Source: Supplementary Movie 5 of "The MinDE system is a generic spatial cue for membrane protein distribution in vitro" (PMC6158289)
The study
The authors rebuild the bacterial MinDE system without cells, from purified proteins on a flat supported lipid bilayer. MinD is an ATPase that binds membrane when it carries ATP; MinE stimulates its ATPase activity. With ATP, the two are known to self-organize into moving patterns on the membrane. The authors ask how other membrane-bound molecules behave alongside them.

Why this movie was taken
It is an inhibitor test on an assay already running with ATP (1 µM MinD, part of it EGFP-tagged, and 1 µM MinE). Sodium orthovanadate (Na3VO4, 2.5 mM), a general competitive phosphatase inhibitor, is added at 161 s. The microscope scan head was lifted for the addition, which gives black images. Left panel, green: EGFP-MinD. Right panel, cyan: Alexa647-streptavidin anchored to biotinylated lipids, able to diffuse within the membrane but practically unable to leave it. Confocal imaging; printed clock runs from 0 to 550 s. Scale bars 50 µm.

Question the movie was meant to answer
How are MinD and the anchored streptavidin distributed on the membrane before and after the inhibitor is added, and on what timescale does any change occur in each channel?

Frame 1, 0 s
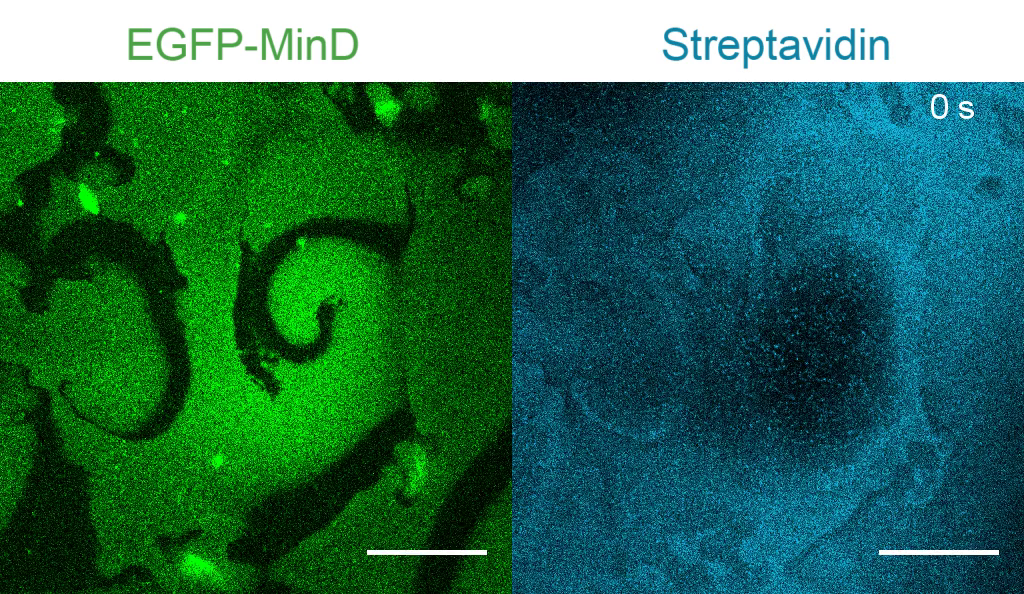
This is a cell-free version of the machinery that helps *E. coli* place its division site. From other work, ATP-bound MinD dimerizes, inserts its amphipathic helices into the bilayer and recruits more MinD as well as MinE. MinE then triggers ATP hydrolysis, so MinD detaches, exchanges nucleotide in solution and rebinds. This cycle sustains travelling waves. Streptavidin has no part in it: held by biotinylated lipids, it can leave a spot only by moving sideways. Vanadate will test whether its distribution depends on the running MinDE cycle, if the inhibitor does act on that cycle.

The system is already patterned. EGFP-MinD covers broad membrane domains separated by MinD-poor bands, from about 5 µm wide at the spiral core to about 20 µm elsewhere, presumably where MinE has released it. Two of these bands curl into spirals, the form of rotating waves, although one frame cannot show motion. Streptavidin is also uneven: a depleted zone more than 50 µm across lies around and below the core of the more central spiral, where MinD is densest, and streptavidin is richer toward its periphery. Faint arcs of streptavidin also follow some MinD-poor bands. This suggests that MinDE has displaced streptavidin laterally, probably over many wave passages, but a membrane defect or uneven illumination could contribute to the dark zone.

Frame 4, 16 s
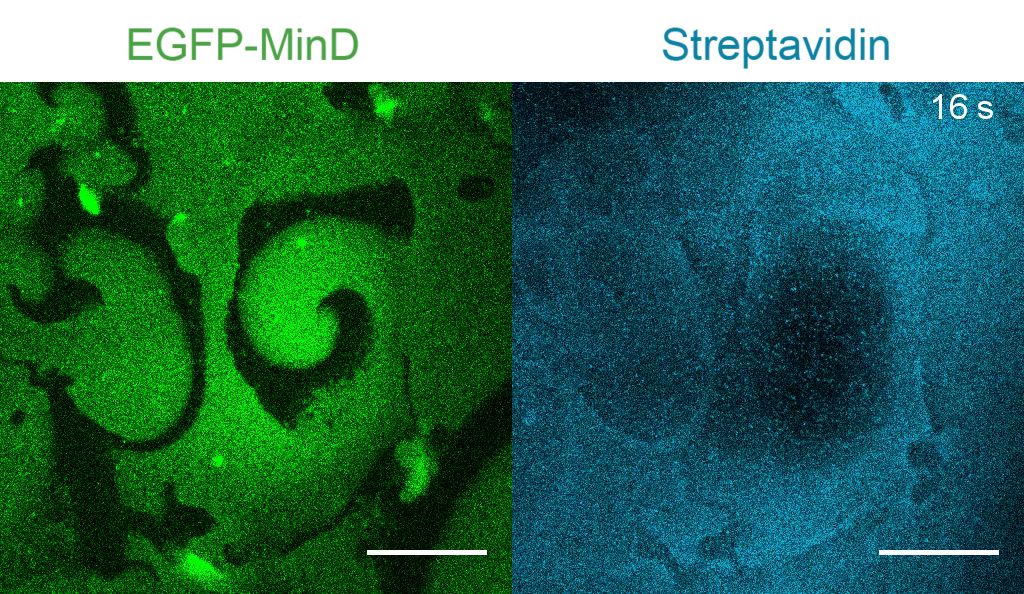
The MinDE cycle is running, and the MinD pattern is travelling, before any vanadate arrives. In the central spiral, MinD-ATP binds along the front of the inner domain, which expands outward by roughly 10 µm in 16 s (about 0.6–0.8 µm/s). Meanwhile MinD leaves the trailing edge of the surrounding domain, so the MinD-poor gap around the core widens and sweeps outward, presumably where MinE has accumulated. This confirms the rotating wave that one frame could only suggest. Below the spiral, a broad MinD-poor band largely refills.

Streptavidin behaves on two timescales. A faint enriched arc keeps company with the outward-moving, MinD-poor band of the neighbouring spiral, as if each wave pushes a little streptavidin sideways. The large depleted zone hardly changes, even where MinD has just been released at the spiral core. It therefore does not mirror local MinD coverage at each instant, which fits slow, net transport built up over many waves, though a fixed membrane defect is not yet excluded.

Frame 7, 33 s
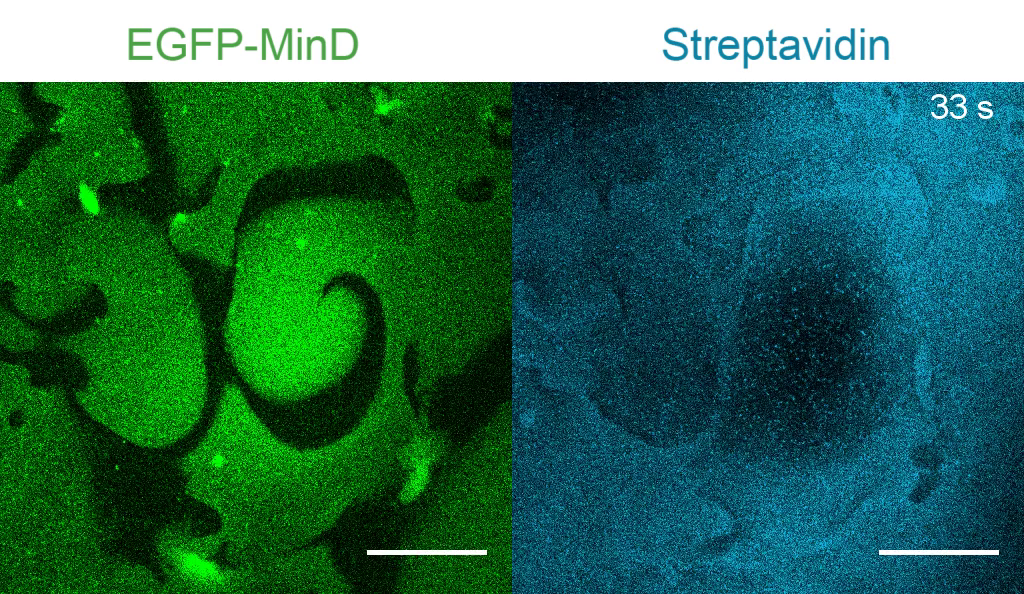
The two neighbouring rotating waves have met, and their MinD-poor zones have merged. The strip of MinD between the spirals is stripped from both sides until it breaks at about 27 s, leaving one continuous gap. MinE probably drives this release. The MinD domains on either side approach but do not fuse, perhaps because residual MinE there delays MinD rebinding. Elsewhere the central spiral keeps turning: its MinD domain advances about 14 µm away from the core on its free side (roughly 0.8 µm/s), but only about 5 µm toward its neighbour.

Streptavidin's fast response is now clearer. Slightly enriched streptavidin follows the merged gap and the MinD-poor arc on the far side of the central spiral, so anchored molecules probably shift sideways into membrane that MinD has vacated. The deep depletion shifts little at its margins and persists around the core, so the slow component outlasts the partial rotation seen here.

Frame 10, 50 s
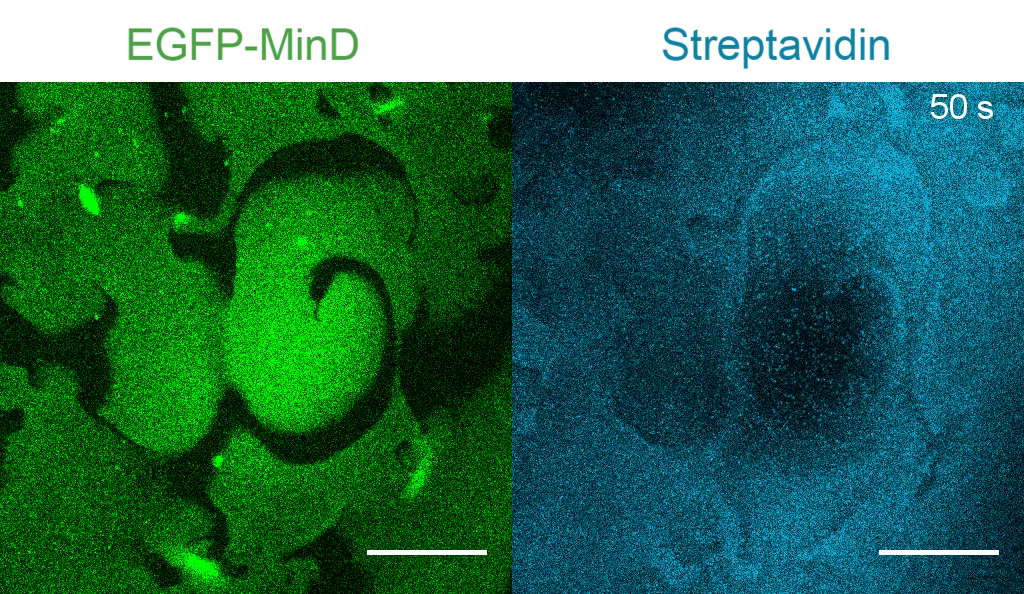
MinD closes the gap between the two rotating waves. As MinD-ATP rebinds from both sides, the domains touch by about 44 s and form one continuous sheet along much of their contact by 50 s. This corrects my earlier reading: the gap delayed fusion but did not prevent it, probably because MinE there had by then dissociated or fallen too low to keep MinD off. On the free lower side, the central domain's front advances about 14 µm (roughly 0.8 µm/s) while MinD ahead of it retreats only about half as far, so the gap narrows. At the core, MinD release carries the gap's tip inward as the spiral turns.

Streptavidin keeps a faint enriched line where the domains met, as if caught between converging MinD fronts. A similar arc now borders the core's depleted zone beside the narrowing gap, giving that edge a sharper outline. This supports sideways displacement by advancing MinD and makes a purely fixed membrane defect less likely, while the deep depletion persists.

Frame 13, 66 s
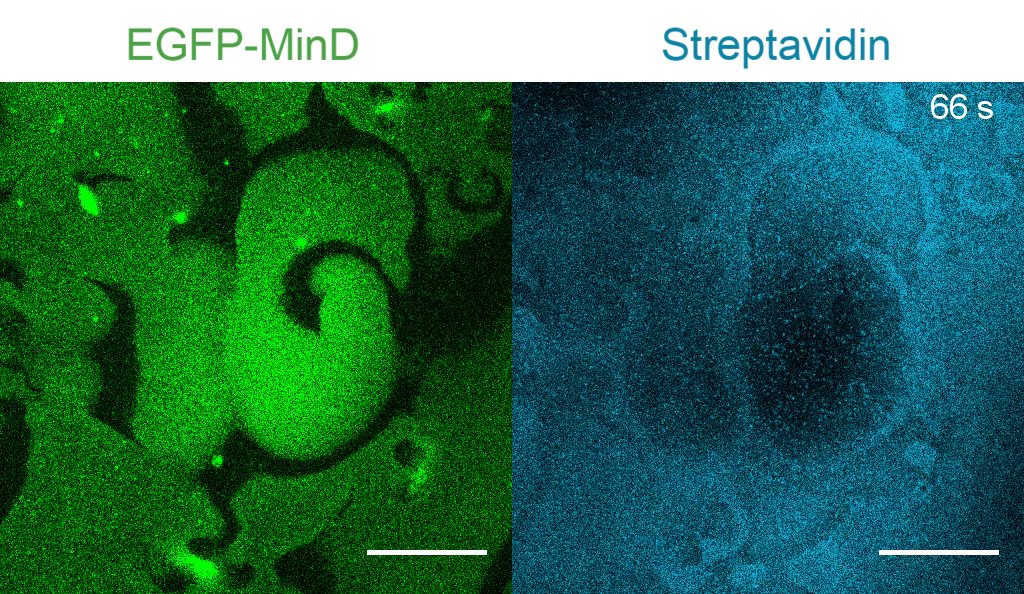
The MinDE cycle keeps the central wave rotating, still without inhibitor. MinD release eats into the dense rear of the outer spiral arm: the MinD-poor gap at the core widens by about 10 µm and its tip pushes deeper, probably because MinE has built up there. Meanwhile MinD-ATP binds along the outer fronts, advancing the lower edge by 9–12 µm. By 55 s MinD has left the strip on the spiral's free side, joining its gap to a large MinD-poor area beyond. The neighbouring domain loses MinD at its rear while a new MinD front follows, though the two spirals' contact stays sealed.

Streptavidin's fast response recurs at new sites, with a faint enriched arc in the neighbour's new gap and a small ring where a MinD-poor curl appears beyond the central spiral. The core stays depleted even under the widened gap. Lateral diffusion at around 1 µm²/s, typical of lipid-anchored proteins, would need minutes to refill it. Its free-side margin shifts slightly outward, consistent with the advancing front pushing streptavidin.

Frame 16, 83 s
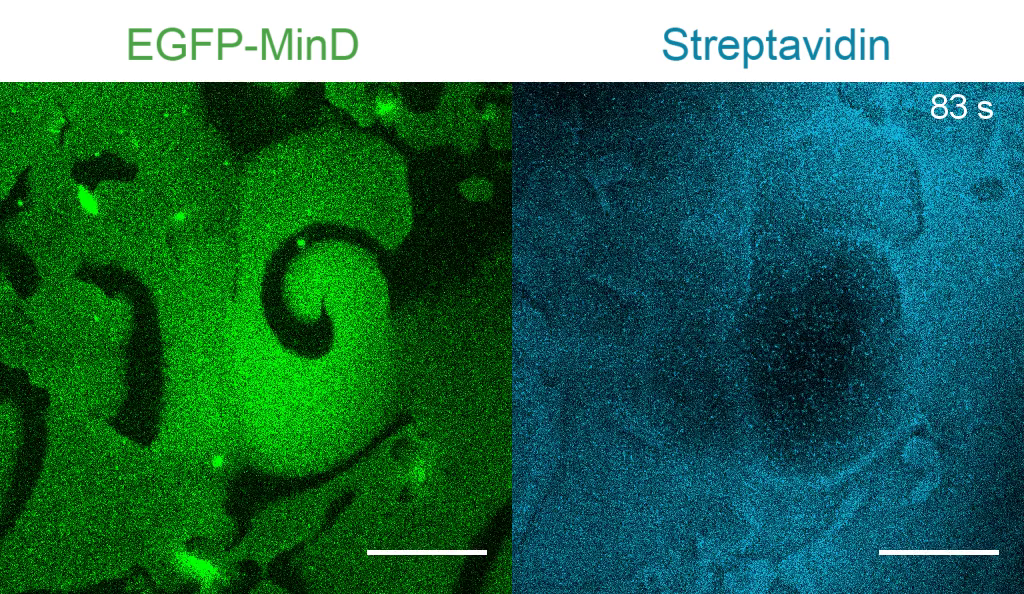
The MinDE cycle keeps turning the central spiral. MinD binding advances the inner front by about 11 µm while MinD release, probably MinE-driven, erodes the arm ahead by about 9 µm. The gap thus travels nearly as a unit, and its tip hooks further around the core. Elsewhere MinD rebinds and seals the gap between the upper arm and its neighbour by 77–83 s, and refills much of the lower free flank. MinD also leaves most of the membrane beyond the upper arm, stranding a small island.

Streptavidin gives its clearest fast response at this island: it is lower beneath the remaining MinD and higher in the vacated membrane around it. A thin enriched line again marks the newly sealed contact. A fine depleted line edges the upper arm, perhaps where MinE is concentrated, though MinE is unlabelled. The core stays depleted even beneath its hooked, MinD-poor gap, so local MinD occupancy alone cannot explain the slow component.

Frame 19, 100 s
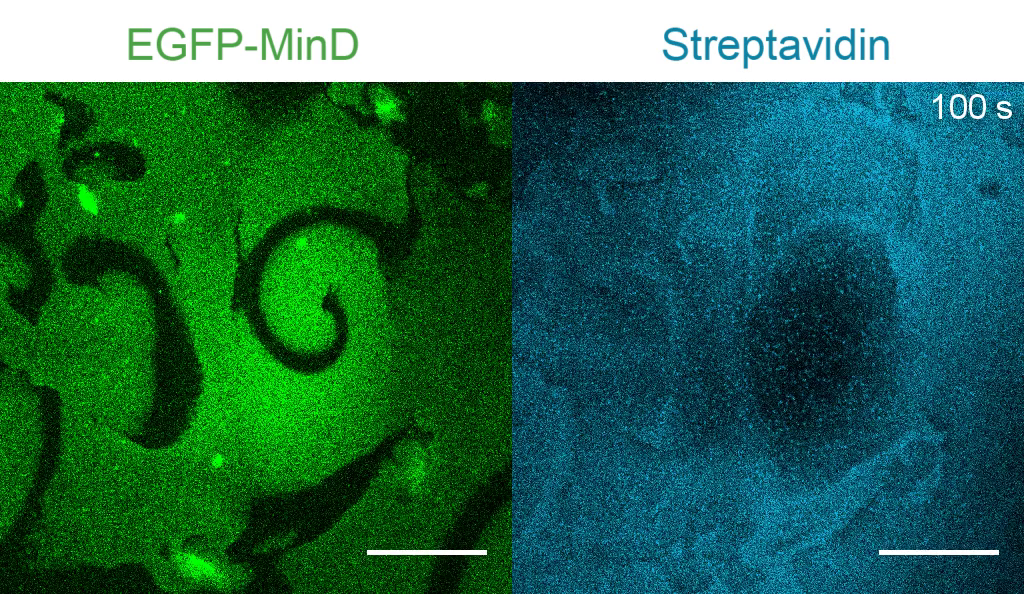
The MinDE cycle reopens part of the seam where the two spirals had merged. MinD leaves along a hairline faint at 83 s, continuous by 94 s and joined to the central spiral's gap by 100 s, probably because MinE became concentrated where the fronts collided. At the core, MinD binding (11–15 µm) outpaces release (5–8 µm), so the gap thins as it sweeps outward. The neighbour's gap advances 11–15 µm with little change in width, so there binding and release keep pace. MinD release also consumes a lens-shaped domain below the spiral, while beyond the upper arm MinD rebinds diffusely across much of the vacated membrane, as if attaching from solution rather than spreading from one front.

Streptavidin brightens in the newly vacated lower band and beneath the neighbour's moving gap, repeating its fast response. The depleted core keeps its place but has a crisper upper rim where the gap passes, consistent with lateral displacement at its edge; its interior does not refill.

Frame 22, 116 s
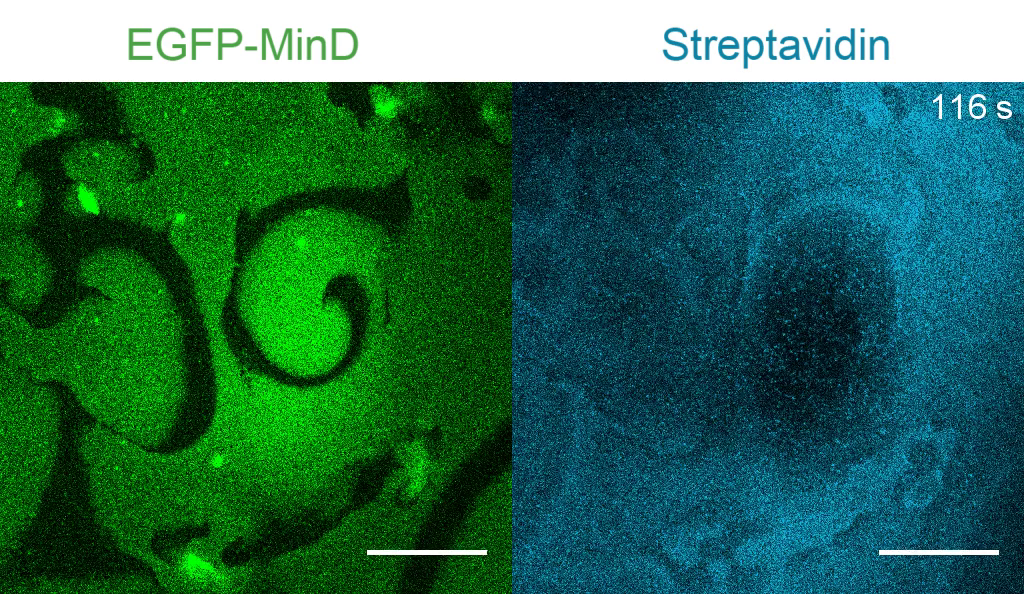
The MinDE cycle keeps both spirals turning, still without inhibitor, and drives their MinD-poor gaps together again. MinD release on both flanks thins the strip between them from roughly 25 to 9 µm, much like the run-up to the break at 27 s. The neighbour's front advances about 13 µm but its rear erodes only about 6 µm, so its gap narrows there; its upper end joins other MinD-poor areas by 111 s. Near the central core, release outpaces rebinding and the gap widens. MinD also refills most of the membrane beyond the upper arm, while a new hairline opens on the free side.

Within that refilled area, MinD leaves one small round spot by 111 s, exactly where the stranded island stood at 83 s and where a similar hole opened near 22 s. Streptavidin there was low under MinD at 100 s and is now high, so the two proteins trade places over a local wave cycle. The streptavidin-depleted core binds MinD densely, arguing against missing bilayer. Streptavidin again marks the spirals' contact and the outward-moving gap above the core, whose depletion persists with a slightly softer free-side margin.

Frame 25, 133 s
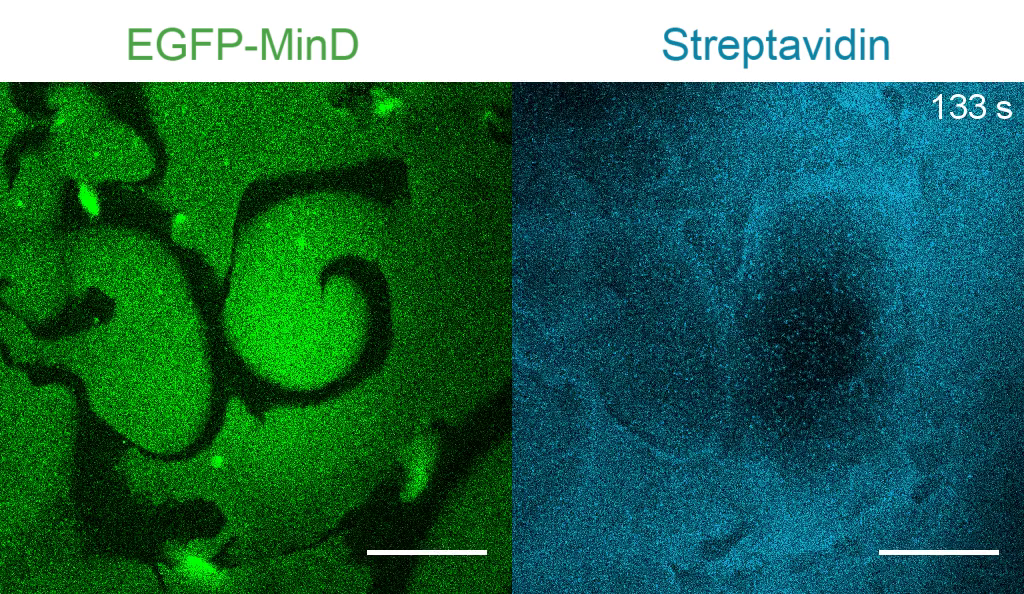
The MinDE cycle has come round once: MinD release cuts the strip between the two spirals again, between 122 and 128 s, about 95–100 s after the first break near 27 s. This suggests a rotation period of roughly that length. As before, MinE probably drives release from both flanks. MinD then rebinds behind the break, with the neighbour's front advancing about 11 µm. On the central spiral's free side, release moves 10 µm or so, reaching the hairline noted at 116 s. MinD refills the lens-shaped area below while leaving membrane on either side of it.

Streptavidin's fast response works in both directions. It brightens in a streak along the newly merged gap and spreads under the widened upper gap, but its lower enriched band fades as MinD returns. In the small round hole beyond the upper arm the exchange also reverses, with MinD coming back as streptavidin falls. The core's free-side rim softens where MinD left, while its interior stays depleted after a full cycle.

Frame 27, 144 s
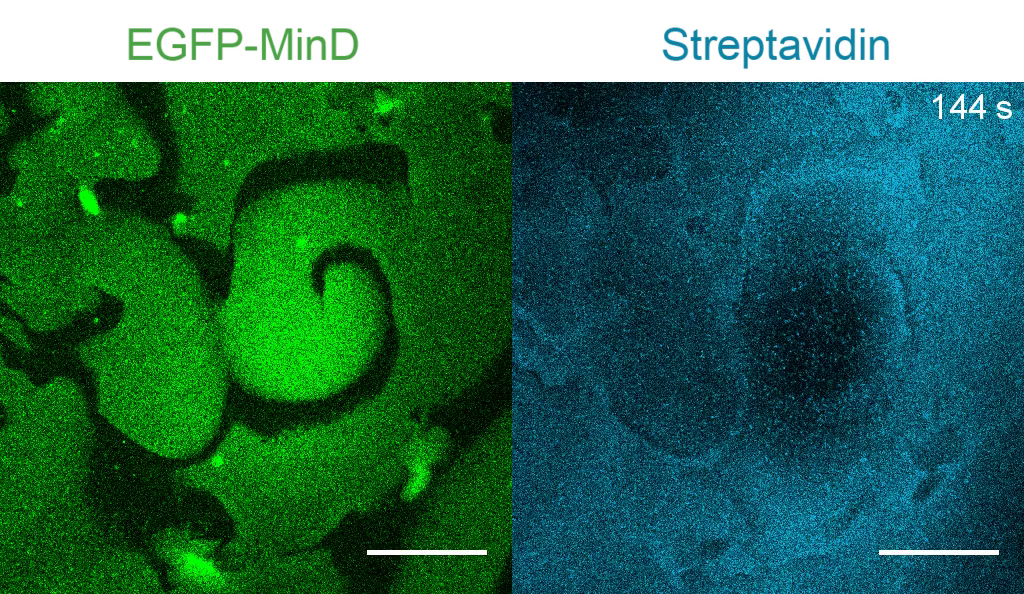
The MinDE cycle repeats its next step on schedule, still without vanadate: MinD-ATP rebinds from both sides and the two spirals' domains come into contact between 139 and 144 s, about 95–100 s after their first contact near 44 s. A second event now supports that rotation period. On the free side, MinD binding advances the central domain about 8 µm while the MinD ahead retreats only about 2 µm, so the gap narrows. Below the core the balance reverses: release outpaces binding and the gap widens. Above the neighbour and beyond the lower free flank, MinD-poor bands move on rather than close, with MinD binding along one edge while it leaves along the other.

Streptavidin thins into a fine enriched line along the closing contact, and a crisp arc appears at the core's free-side rim as the MinD front arrives. That rim, softened when MinD left, thus sharpens again within about 10 s, consistent with sideways displacement by binding MinD. The core's interior stays depleted, so the pre-inhibitor baseline is fast edge shifts over a persistent deep depletion.

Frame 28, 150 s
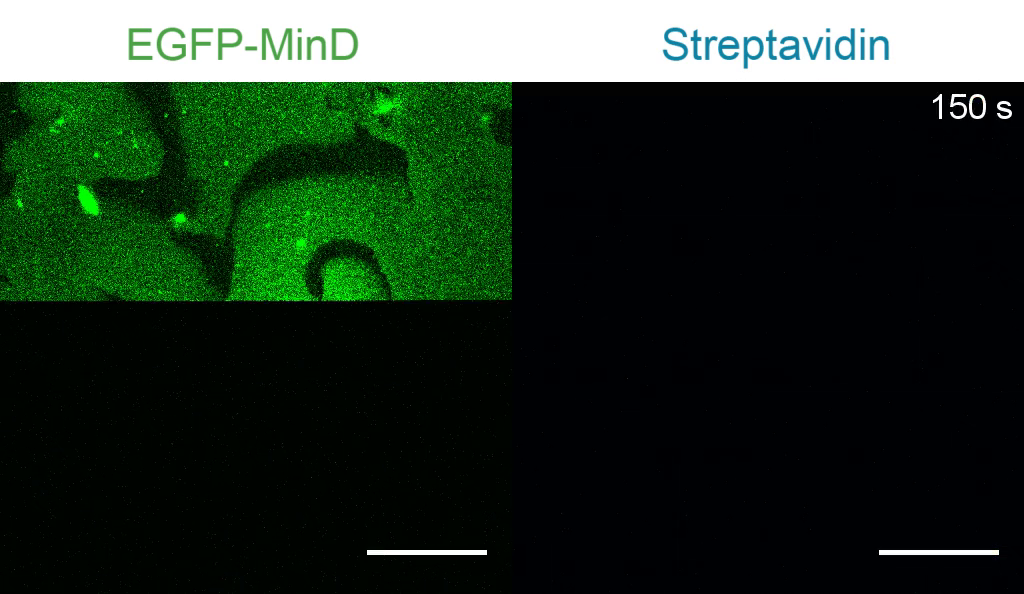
The MinDE cycle is still running as the scan head is lifted to add vanadate. The lower half of the MinD panel and the whole streptavidin panel are black because imaging stopped partway, so neither protein can be said to have left the membrane. The inhibitor arrives only at 161 s.

In the part that was scanned, the central wave keeps turning. MinD release carries the outer edge of the upper gap about 4 µm outward in 6 s (roughly 0.7 µm/s), while rebinding behind it advances perhaps half as far, so the gap widens. A new notch opens from it, where MinE-driven release has probably run ahead of the smooth front. The hooked gap around the core shifts outward by about 2–3 µm nearly as a unit, but MinD rebinding thins it on the free side. Waves were therefore still moving normally just before the inhibitor, and the last streptavidin reference remains the depleted core at 144 s.

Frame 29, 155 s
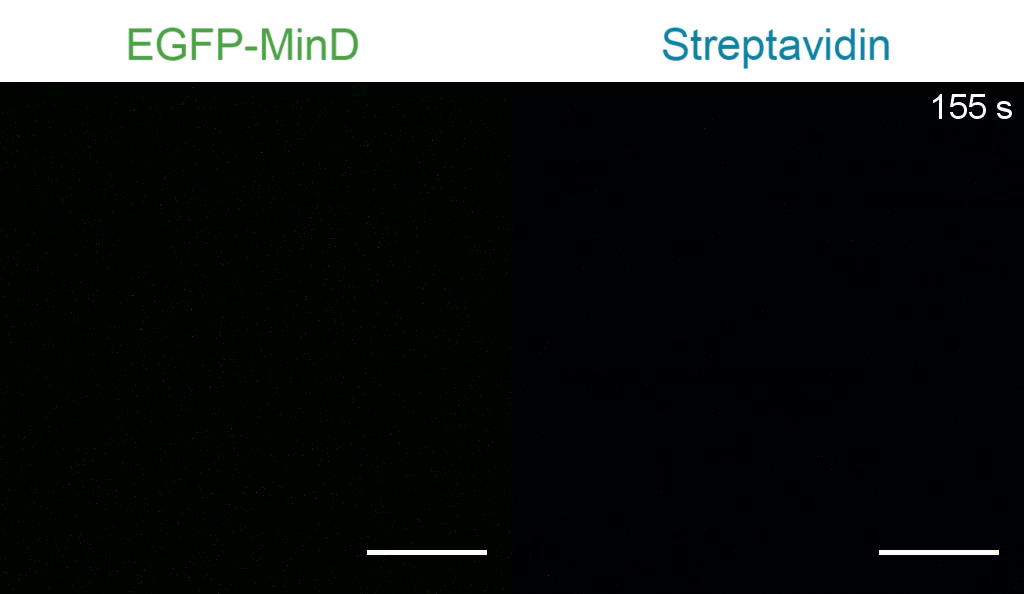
The MinDE system cannot be observed here: both channels are black because the scan head is lifted, so this says nothing about whether MinD or streptavidin is on the membrane. Vanadate is not due until 161 s, so MinD is probably still binding and being released as before. At about 0.7–0.8 µm/s its fronts would move only some 4 µm in these 5 s.

The blackout does limit the timing. Any MinD change completed before imaging resumes can only be bracketed, and the wave pattern will have moved on regardless of the inhibitor. The streptavidin-depleted core is the steadier reference: it kept its place through a full rotation, and its anchored molecules can refill it only by lateral diffusion, which should take minutes over tens of micrometres. A short gap should therefore hide little of its slow response.

